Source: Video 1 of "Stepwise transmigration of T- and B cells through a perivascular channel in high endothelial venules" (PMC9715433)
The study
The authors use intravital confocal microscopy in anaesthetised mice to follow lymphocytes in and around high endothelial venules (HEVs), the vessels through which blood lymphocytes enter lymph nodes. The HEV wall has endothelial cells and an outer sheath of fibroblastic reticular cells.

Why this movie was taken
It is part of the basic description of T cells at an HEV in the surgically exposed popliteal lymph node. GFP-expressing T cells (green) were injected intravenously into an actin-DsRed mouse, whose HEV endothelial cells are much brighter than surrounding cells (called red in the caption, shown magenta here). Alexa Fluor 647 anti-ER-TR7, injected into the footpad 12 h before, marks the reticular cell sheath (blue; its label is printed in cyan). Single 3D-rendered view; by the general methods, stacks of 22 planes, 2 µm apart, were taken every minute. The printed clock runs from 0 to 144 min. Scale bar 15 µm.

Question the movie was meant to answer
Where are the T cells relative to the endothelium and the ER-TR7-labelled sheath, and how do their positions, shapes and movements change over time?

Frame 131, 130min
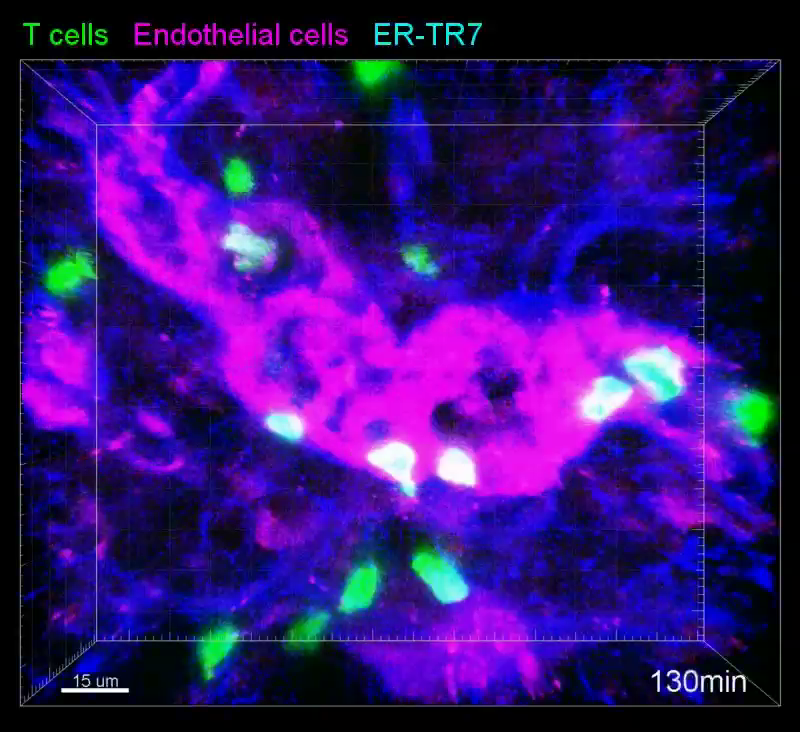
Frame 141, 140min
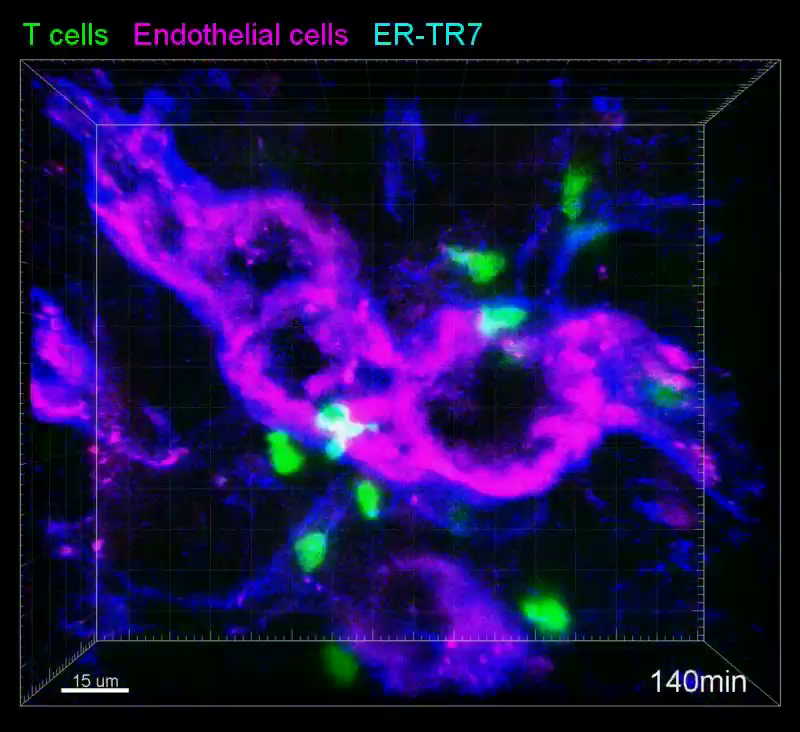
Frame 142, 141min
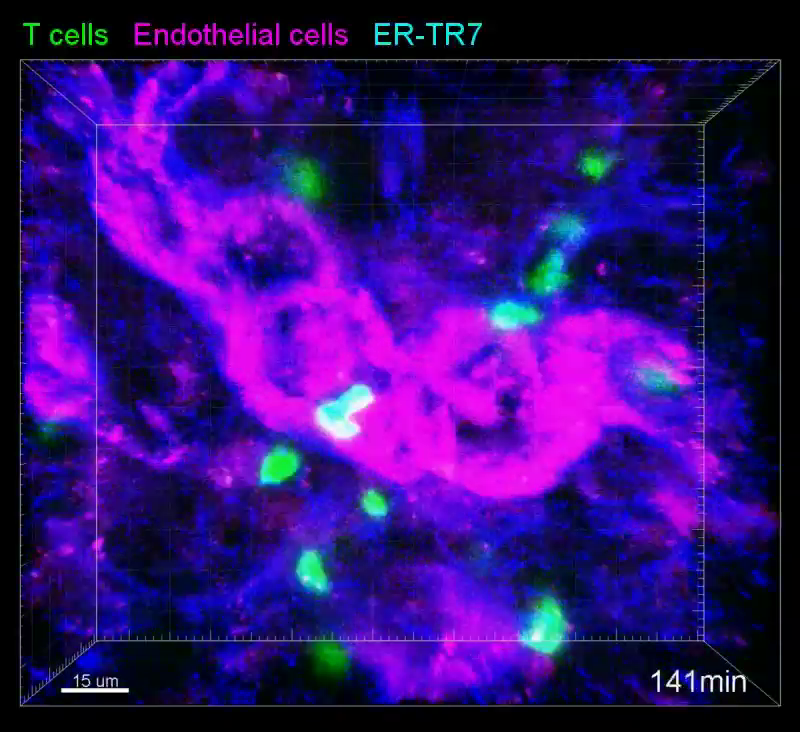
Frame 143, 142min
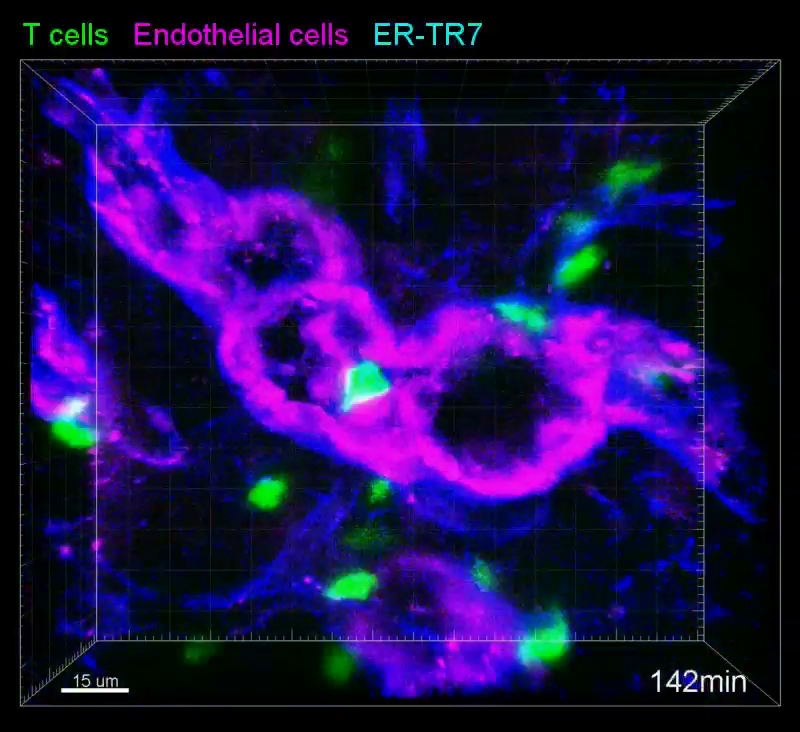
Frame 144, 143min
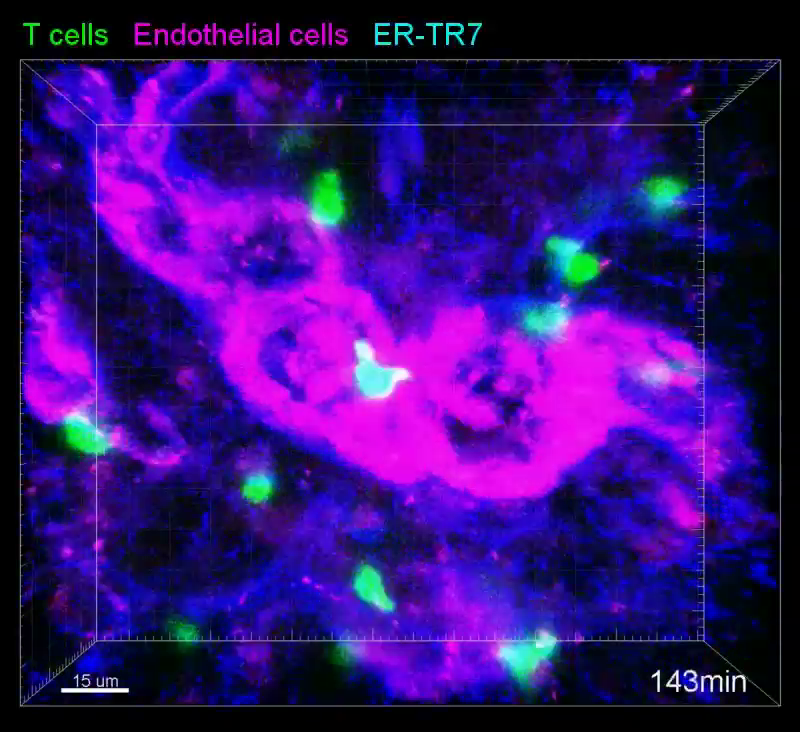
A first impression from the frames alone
A T cell probes the sheath, gives up and moves back inward. Frames and notes: a wall cell keeps a tip toward the sheath until 137 min and then withdraws it. The GFP becomes branched or V-shaped at 139-141, a wedge farther inward at 142, multi-pronged at 143 and a bent body at 144. A neighbour apparently exits at 139-140. Inference: commitment may be reversible and set by the cell's own state, not only by the site. The branched mass at 139 could contain two cells, so identity is the weak link.

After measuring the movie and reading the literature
A T cell abandons one vessel exit
One T cell in the wall of a lymph-node vessel repeatedly pushed a pointed tip to the outer sheath over about a quarter of an hour, then pulled back and probably crawled away along the vessel wall, while a neighbouring cell left nearby.

This is one cell in one vessel, and the tests that would settle it (raw 3D tracking, tip depth in every frame, a count of all wall cells) could not be run from rendered movies.

T cells entering a lymph node cross the endothelium, crawl in a narrow channel under the reticular-cell sheath, then cross the sheath. The first reader saw a cell probe the sheath and turn back, but feared that a branched shape at 139 min hid two cells.

It very probably does. At 138 min a large and a small cell lie separately in the wall; at 139 they touch; at 140 a large body remains inside and a small cell is outside. Areas go 1841 + 811 px, then 2950, then 1778 + 722. Size is a weak label here, because the small cell's area more than doubled in the minute before. Video 4 helps: it is the same vessel at the same minutes in sections, and its 'T cell #3', which leaves at 139-140, is at 138 a deeper cell about 12 um to the side of a large shallow one. Against this, the two bodies look connected in the section at 139.

The tip was not held steadily. In 8 of 12 usable frames from 122 to 136 min it lay 2.5-3.6 um beyond the endothelial border; in two it was within error of the border, and in two (123, 128 min) at or inside it. It was withdrawn between 136 and 138, in frames of matching brightness. Cells emerged beside the tip at 126, 128 and 132-134 min, each a chance for one cell to be mistaken for another, or for crowding.

The move 'inward' is probably crawling around the wall. At 142 min the cell sits at roof depth with sheath label on its outer face; but it fills a gap in the endothelium and reaches toward the lumen, so a true return is not excluded. The exit at 139-140 was about 14 um from the probed point, so it does not show one spot open to one cell and shut to another.

The source paper describes long channel dwell, searching and hot spots, and Fig 3B marks the exiting neighbour but not the pointed cell. Its 1-4 min crossing times count completed crossings and are not directly comparable. I did not read its Discussion or full Methods. Long, lively stays in HEV pockets are known (PMC6581778). What is left is one likely abandoned exit attempt. Why the cell left, including any role of its own state, is untested.

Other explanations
1. Swap at 139-140: the prober exits. 0.15. For: merging, and connected green in V4 ZY at 139. Against: sizes and the separate depths at 138.
2. Earlier swap at 126-128 or 132-134, making two or more shorter probes. 0.2. For: cells emerge beside the tip and the tip draws back at 128. Against: the body keeps its place.
3. Return into endothelium or lumen. 0.2. For: roof gap with green toward the lumen. Against: wall depth, blue on the outer face.
4. Tip overlies the sheath only in projection. 0.2. Against: one single-plane panel, one time.
5. Display or drift artefact. Under 0.05. The dark/bright changes fit depth shifts of the stack, but withdrawal lies between like frames.
6. Crowding by the neighbour at 132-134. Not excluded; competes with a cell-intrinsic decision.
(Rivals overlap and need not sum to one.)

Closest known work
Nearest: PMC9715433 (source, opened in part): same vessel; long channel dwell, searching, detours under PNAd block, exit hot spots. Left as new: one example of a cell leaving a site after repeated tip extension.
PMC6581778 (opened, keyword passages): naive lymphocytes stay many minutes in dynamic HEV pockets and then cross again to escape. Same: long wall residence with shape change. Differs: passages read describe no withdrawal from a begun sheath crossing; reversal is shown only in the interstitium.
PMC9672103 (opened, keyword passages): neutrophil motility under the endothelium and pericyte hot spots; no retraction passage found.
PMC5810271 (abstract only): subendothelial crawling of T cells.
Boscacci et al. and Park et al.: known here only through the source's introduction.

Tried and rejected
Single branched cell at 139 min: disfavoured by size and by V4 at 138, not fully excluded (V4 ZY at 139 is connected). Depth-shift artefact: rejected for the withdrawal, accepted for dark/bright frames. Continuous holding of the tip: rejected. 'Same site' for the 139-140 exit: rejected; the exit fragment (about 350,460) is roughly 60 px, 14 um, from the tip (about 405-420, 490-505). Right-flank border estimates in a check were unreliable and not used. Five searches found no report of an abandoned sheath crossing.

